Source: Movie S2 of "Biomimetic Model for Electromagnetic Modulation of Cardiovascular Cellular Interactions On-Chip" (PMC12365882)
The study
The authors build an organ-on-chip with electrically conductive, magnetically responsive scaffolds. They culture human induced pluripotent stem cell-derived cardiomyocytes (iPSC-CMs) on it, alone or with human endothelial cells (HUVECs), and test the effects of electrical and magnetic stimulation.

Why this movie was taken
It is the reference recording of iPSC-CMs alone, listed as a differentiated cardiomyocyte culture on day 21 (the text also mentions an evaluation on day 20). According to the text, the monoculture was on polystyrene plates, before seeding on scaffolds, with no HUVECs and no stimulation. Cells come from the Gibco episomal human iPSC line. It is a single greyscale transmitted-light view with no fluorescent marker named; the black borders are not part of the image. Scale bar 100 µm. The frame interval and duration are not stated and no clock is printed; many frames are repeats.

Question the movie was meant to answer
Do the cells in this culture show contractile movement, and if so, where, how often and how coordinated is it across the field?

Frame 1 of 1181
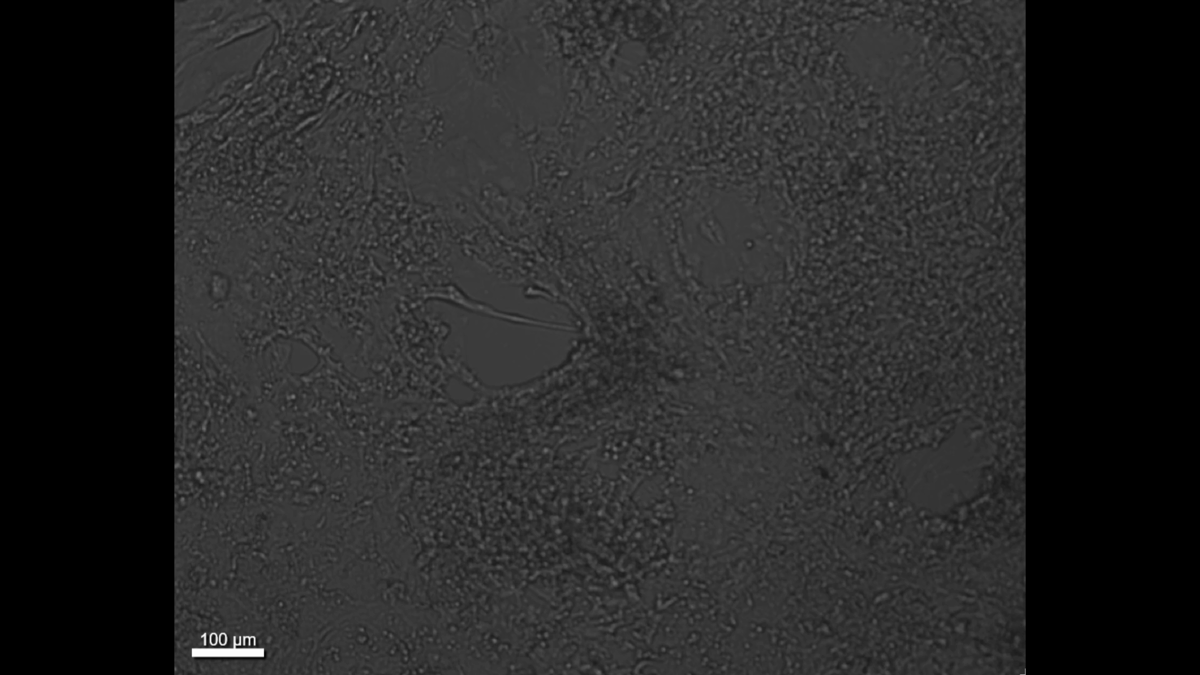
The iPSC-derived cardiomyocytes have grown into an uneven, mostly connected sheet: thick, granular, tightly packed patches joined by thinner stretches where cells lie flat, interrupted by gaps that look cell-free or nearly so. A slender cellular strand bridges the largest gap and is anchored at a dense cluster on its far side. Its straightness suggests it is under tension, so it should act as a strain gauge if that cluster pulls. Bundles of aligned, elongated cells near one corner could be cardiomyocytes or the fibroblast-like cells that often persist after differentiation; without a marker, contrast comes only from cell thickness and refraction, and identity cannot be settled.

In iPSC-cardiomyocytes generally, pacemaker-like depolarisation opens L-type calcium channels, calcium entry triggers further release from the sarcoplasmic reticulum, and calcium binding to troponin lets myosin pull on actin until SERCA and the sodium-calcium exchanger clear the calcium. Gap junctions pass the depolarisation between neighbours, so a well-connected sheet beats together, whereas gaps or non-muscle cells can delay or block the spread.

With no stimulation or endothelial cells, the recording tests this intrinsic rhythm and coupling. One frame cannot show beating, so whether the sheet is contracted or relaxed here remains unknown.

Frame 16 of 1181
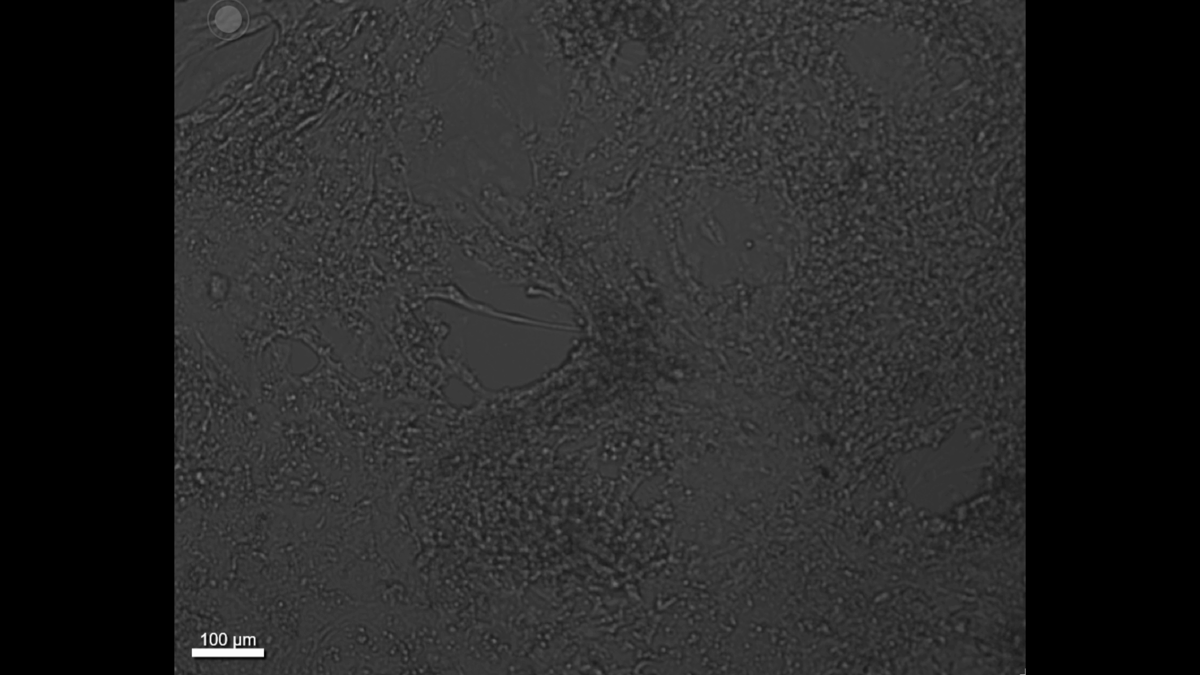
The cardiomyocyte sheet relaxes from what was probably a contraction already under way in the opening frame. Cells along the lower rim of the large gap slide back by about 3.5 µm, cells on the cluster's far side by about 3 µm, and the distant sheet also shifts outward, so the movement spans much of the field. Most of it is over by frame 13. Regions move in different directions, while flat cells in the patch between the cluster and the distant sheet barely move, so stage drift cannot explain it.

The distant sheet leads: it has nearly settled by frame 7, when the gap's rim has hardly begun. If this is relaxation, calcium is falling, myosin is releasing actin, and stretched matrix and elastic titin are restoring cell length; one one-way shift cannot prove that phase or give a rhythm. The strand's anchored end moves about 3 µm back with the cluster, away from its other end, so the strand is drawn out slightly as the rim withdraws.

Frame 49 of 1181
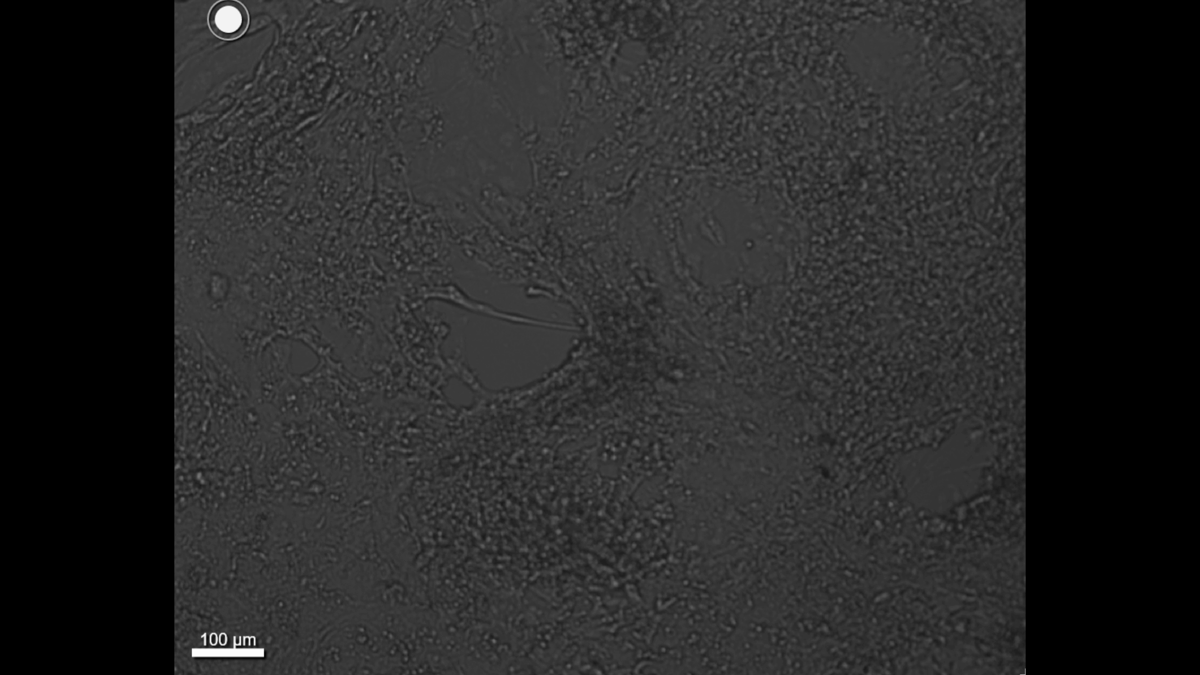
The cardiomyocyte sheet stays still through this interval, consistent with a resting pause after the small shift seen earlier. Granular cells on either side of the thin patch keep their positions, the dense cluster neither gathers inward nor spreads, and the strand across the large gap keeps its length and angle. Staying in the new position fits the idea that the earlier shift ended in a relaxed state, but a single displacement followed by stillness does not prove it was a beat.

If this is diastole, cytosolic calcium is probably low and few myosin heads are bound to actin, while any pacemaker-like cells drift slowly toward threshold; none of this is visible in unlabelled cells. Because many frames are repeats and the frame interval is unknown, the length of the pause gives no beating rate, and a brief or very small twitch could be missed.

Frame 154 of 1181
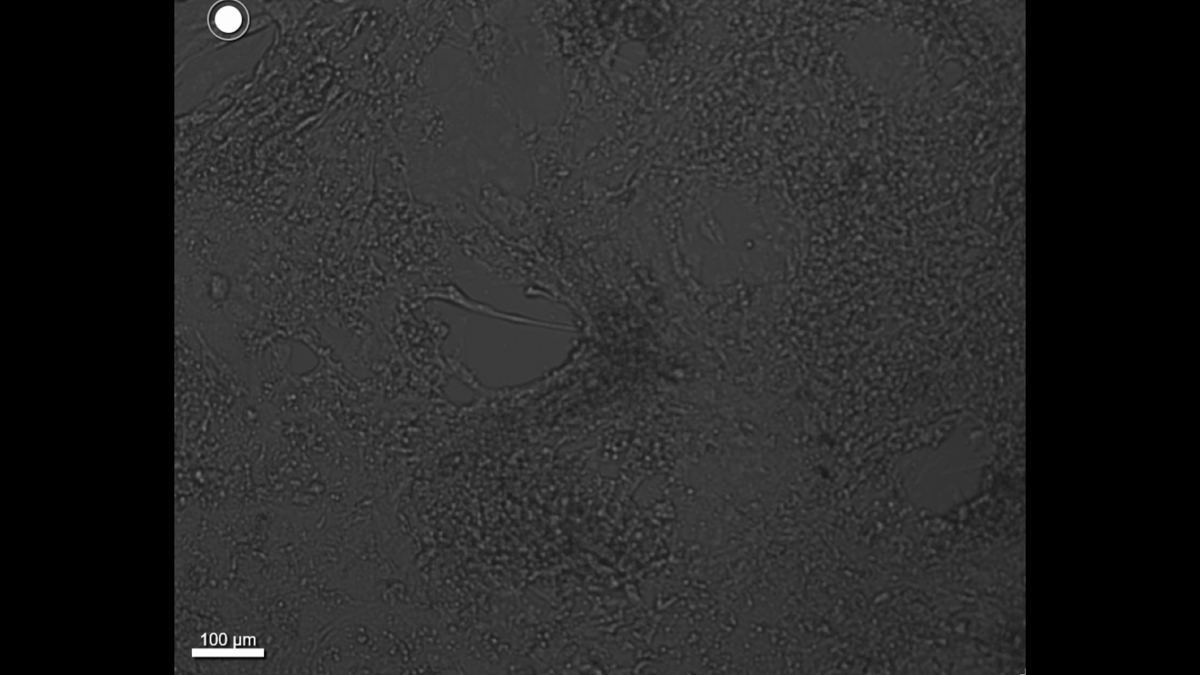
The cardiomyocyte sheet contracts at the end of this interval, after a long quiet period. Cells hold their places through frame 137, begin to move by frame 139 and are near full shortening at frame 154. Cells on the lower rim of the large gap move about 3 µm into it, far-side cells of the cluster about 3 µm toward the neighbouring thin patch, and the distant sheet almost 3 µm inward toward the middle of the field. This reverses the first shift, which strengthens the reading of that shift as relaxation and of the pause as diastole.

Probably an action potential has spread through gap junctions, raising calcium so that myofibrils shorten against the plate and neighbouring cells. These separated regions start within about one image update of each other, so they beat together. The corner bundles move only about 0.4 µm and may be non-muscle, uncoupled or firmly anchored. The strand's anchored end is carried a few micrometres into the gap, toward its other end, so the cluster unloads the strand rather than pulling on it.

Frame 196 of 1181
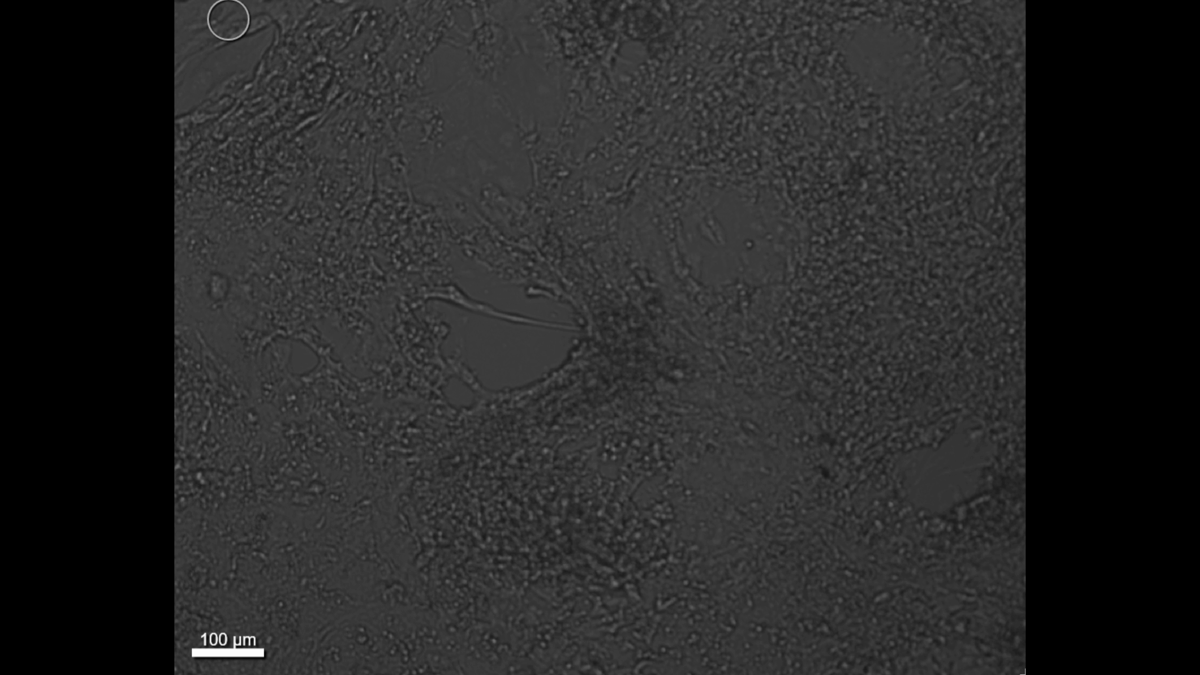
The cardiomyocytes finish the contraction and let go, giving the first full beat seen in sequence. Shortening peaks around frames 155 to 167, reaching nearly 4 µm at the large gap's rim, and the sheet is back at rest by about frame 190. The release is staggered: the distant sheet is half relaxed by about frame 167, the cluster's far side by about 172, and the gap's rim and the granular patch beyond the gap near 178 to 181. The opening relaxation also began in the distant sheet.

Probably SERCA and the sodium-calcium exchanger lower cytosolic calcium, letting cross-bridges detach while titin and stretched surroundings return the cells. Early release in one region could reflect shorter action potentials or faster calcium removal there, or late cells still pulling on early ones; motion alone cannot separate these. In other iPSC-cardiomyocyte sheets, relaxation likewise begins in its own region rather than following the path of excitation (PMC7511828).

The two relaxations lie about 166 frames apart, a first hint of a slow rhythm. The strand's anchored end moves back with the rim, and the corner bundles shift only about 0.4 µm.

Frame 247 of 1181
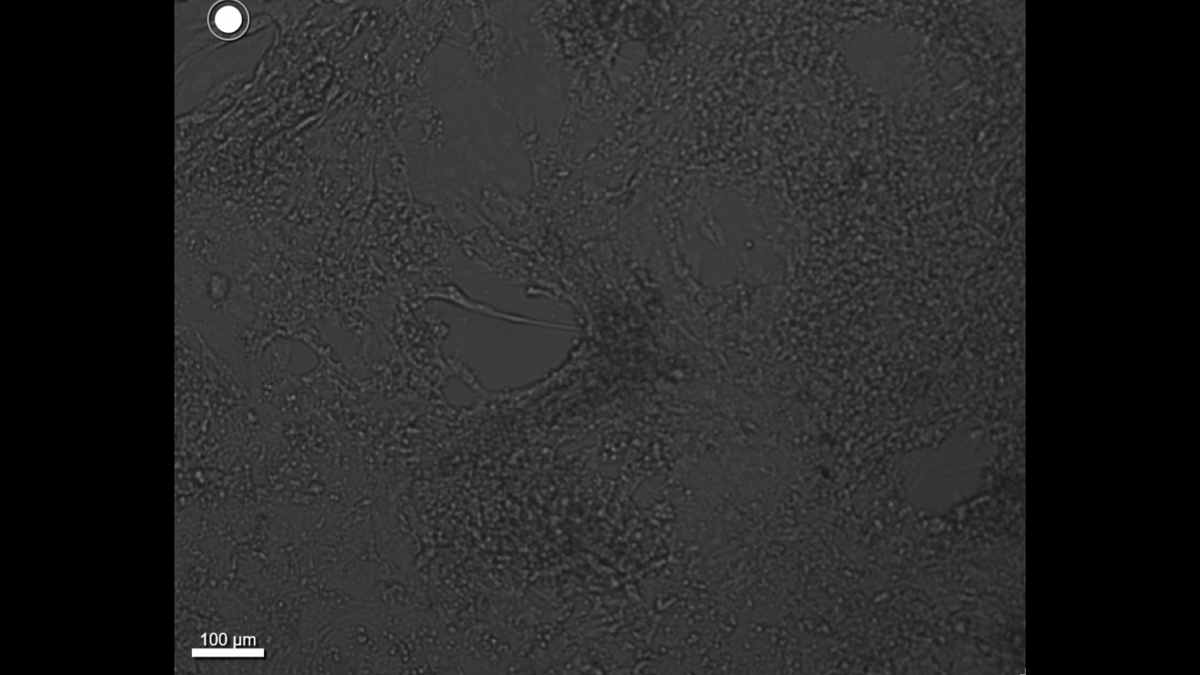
The cardiomyocytes rest through this interval. After the relaxation completed by about frame 190, the granular cells below the dense cluster keep their positions, the smooth spaces among them stay open, and the strand keeps its length and anchorage. The distant sheet is equally still, so the whole field shares this pause. A relaxed position held this long fits a diastole between slow beats, probably with cytosolic calcium low and pacemaker-like cells drifting toward the next firing threshold, though neither is visible here.

The circle overlaid on the image fills near frame 245 with no shortening by frame 247. Its previous filling, near frame 127, came about 12 frames before the sheet contracted, so pacing cannot yet be excluded. The background describes no stimulation, and whether a contraction follows this mark, or others occur without it, would separate the readings.

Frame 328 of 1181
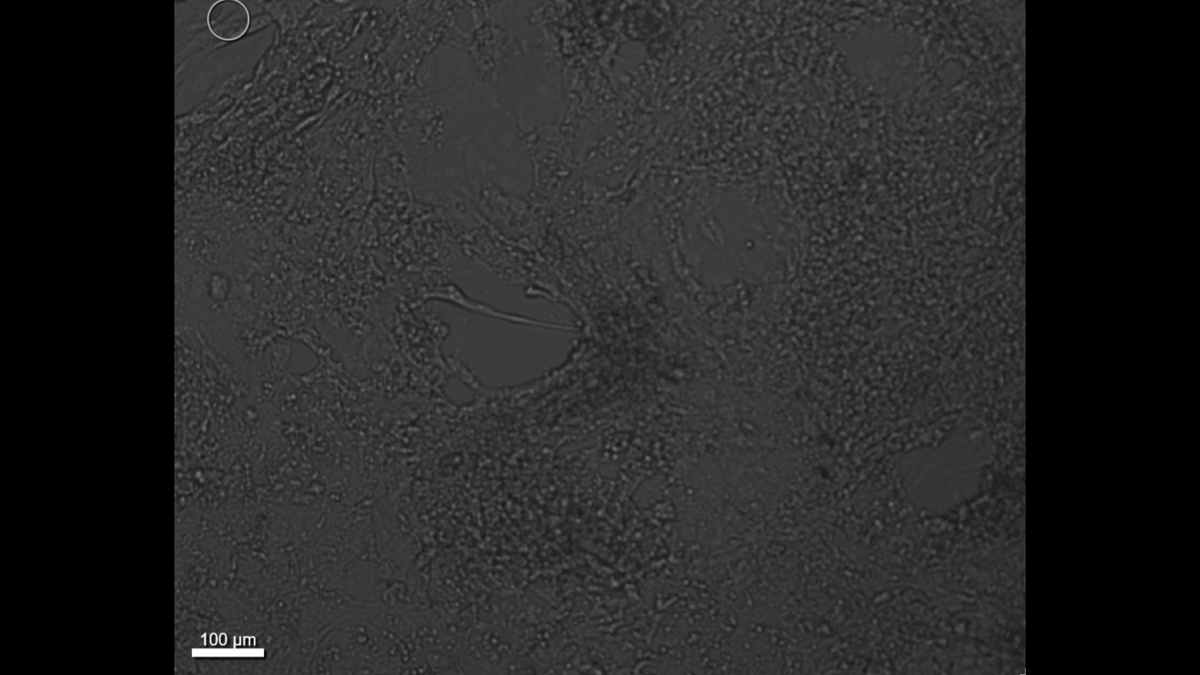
The cardiomyocyte sheet starts a second complete beat near the end of this interval, after resting through about frame 315. By frame 317 the gap's rim, the cluster's far side, the granular patch beyond the gap and the distant sheet are all moving, and by frame 328 each has covered most of its path, about 3 µm at the rim and in the distant sheet. They shift in the same directions as in the previous beat, so the same cells are probably pulling against the same attachments.

Half-contraction falls about 176 frames after the last one, close to the spacing of the two earlier relaxations. That supports a slow, steady pacemaker driving a coupled sheet, probably by spontaneous depolarisation in pacemaker-like cells that gap junctions pass on; the site of origin is not resolved because the regions start within about one image update of each other.

The overlaid circle filled near frame 245 with no contraction, then emptied near 307, about 10 frames before this one. A filling without a beat argues against the mark showing effective pacing.

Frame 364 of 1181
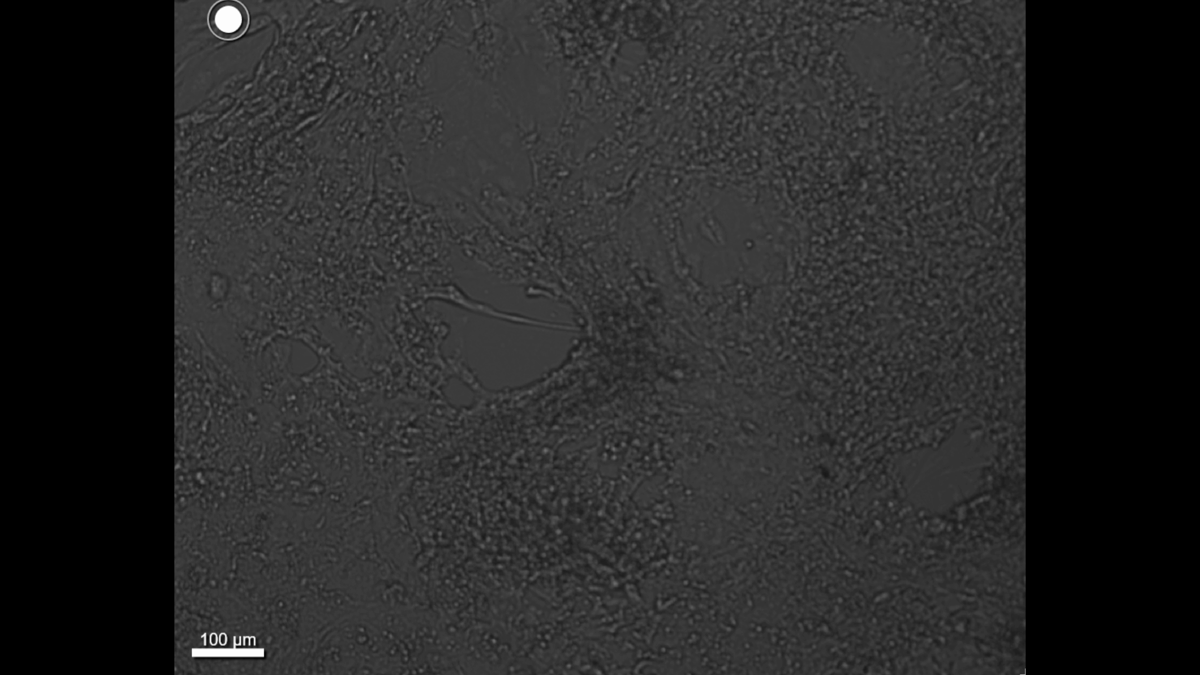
The cardiomyocytes complete the second full beat: they reach peak shortening around frames 335 to 341, then relax and are at rest by frame 359 to 365. At the peak the large gap's rim has moved nearly 4 µm and the distant sheet almost 3 µm, the same distances as in the previous beat, so the contraction is highly repeatable.

Relaxation is again staggered. By frame 349 the distant sheet is almost back at rest and the cluster's far side has released most of its shortening, while the gap's rim still holds about three quarters of its displacement and the granular patch beyond the gap about four fifths. A repeat of this order suggests a stable regional difference, probably in action-potential duration, calcium removal or mechanical load. Cells still contracting next to cells that have let go would stretch them, which could hasten their return.

The overlaid circle fills near frame 365, when the sheet is already relaxed, so the mark does not report contraction.

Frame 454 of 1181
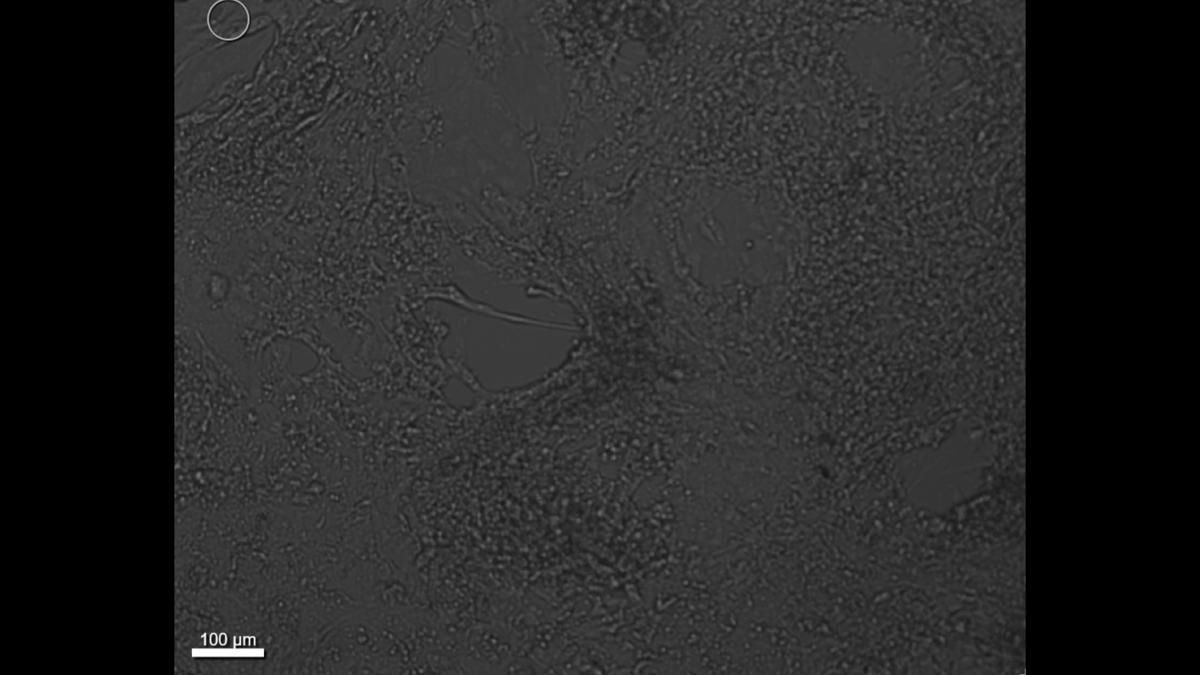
The cardiomyocytes rest throughout this interval, the diastole that follows the second complete beat. Cells around the small openings keep their spacing, the gap's rim and granular patch below the dense cluster stay in the relaxed position, and the distant sheet is equally still. The tissue therefore returns after each beat to nearly the same shape, so neither lasting shortening nor visible remodelling is building up.

Probably cytosolic calcium is low and few cross-bridges are attached, while pacemaker-like cells drift toward threshold. Automaticity in iPSC-cardiomyocytes is thought to arise from coupled membrane and calcium clocks (PMC13466060), but none of this is visible without a label. A pause across the whole field is expected if one source drives a connected sheet.

The overlaid circle empties near frame 425 with no mechanical response, again separating the mark from beating.

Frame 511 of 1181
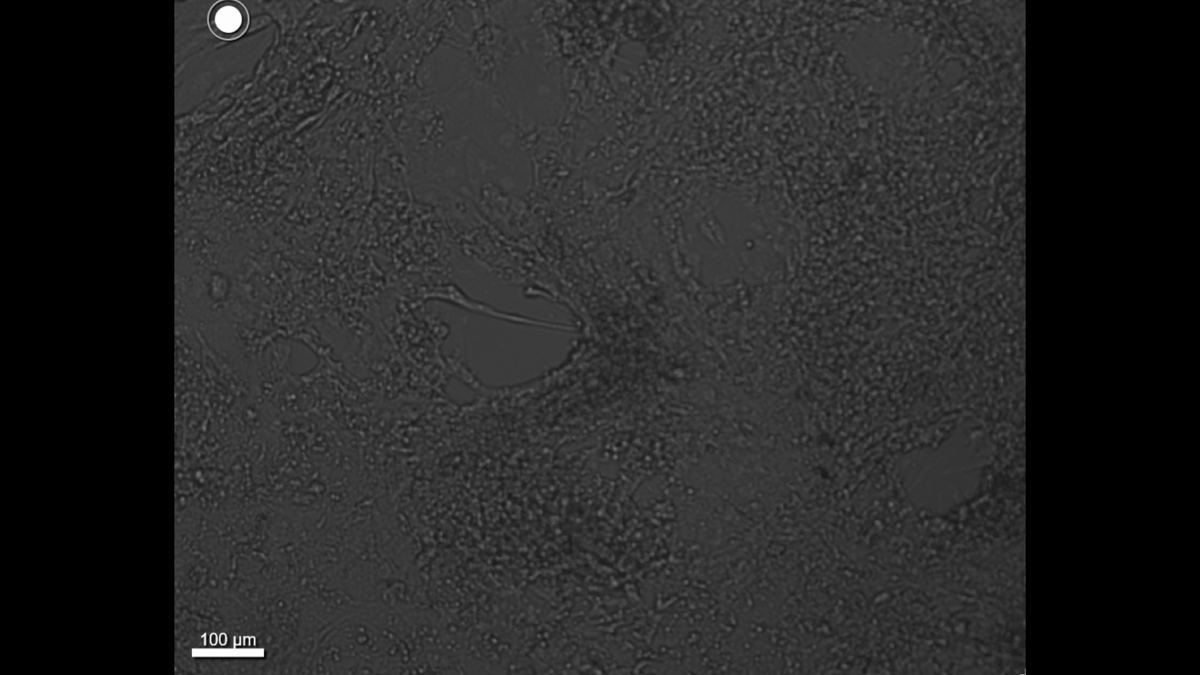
The cardiomyocyte sheet contracts again at the end of this interval, its third complete onset. It rests through frame 491, begins to shorten at about frame 493 and is close to its peak at frame 511, when the large gap's rim has moved about 3.7 µm into the gap, far-side cells of the cluster about 3.3 µm and the distant sheet about 2.7 µm inward. The strand's anchored end rides into the gap with the rim.

Half-contraction comes about 179 frames after the last one, against 176 before, so the tissue now shows a regular slow rhythm rather than occasional firing. Distant regions start within about one image update of each other, which probably means excitation crosses the field quickly through gap junctions, including the thinner stretches or routes around them.

The overlaid circle fills near frame 481, about 12 frames before shortening. Its earlier changes near frames 365 and 425 had no response, and it alternates on an even cycle of about 118 frames, so a display indicator remains likelier than pacing.

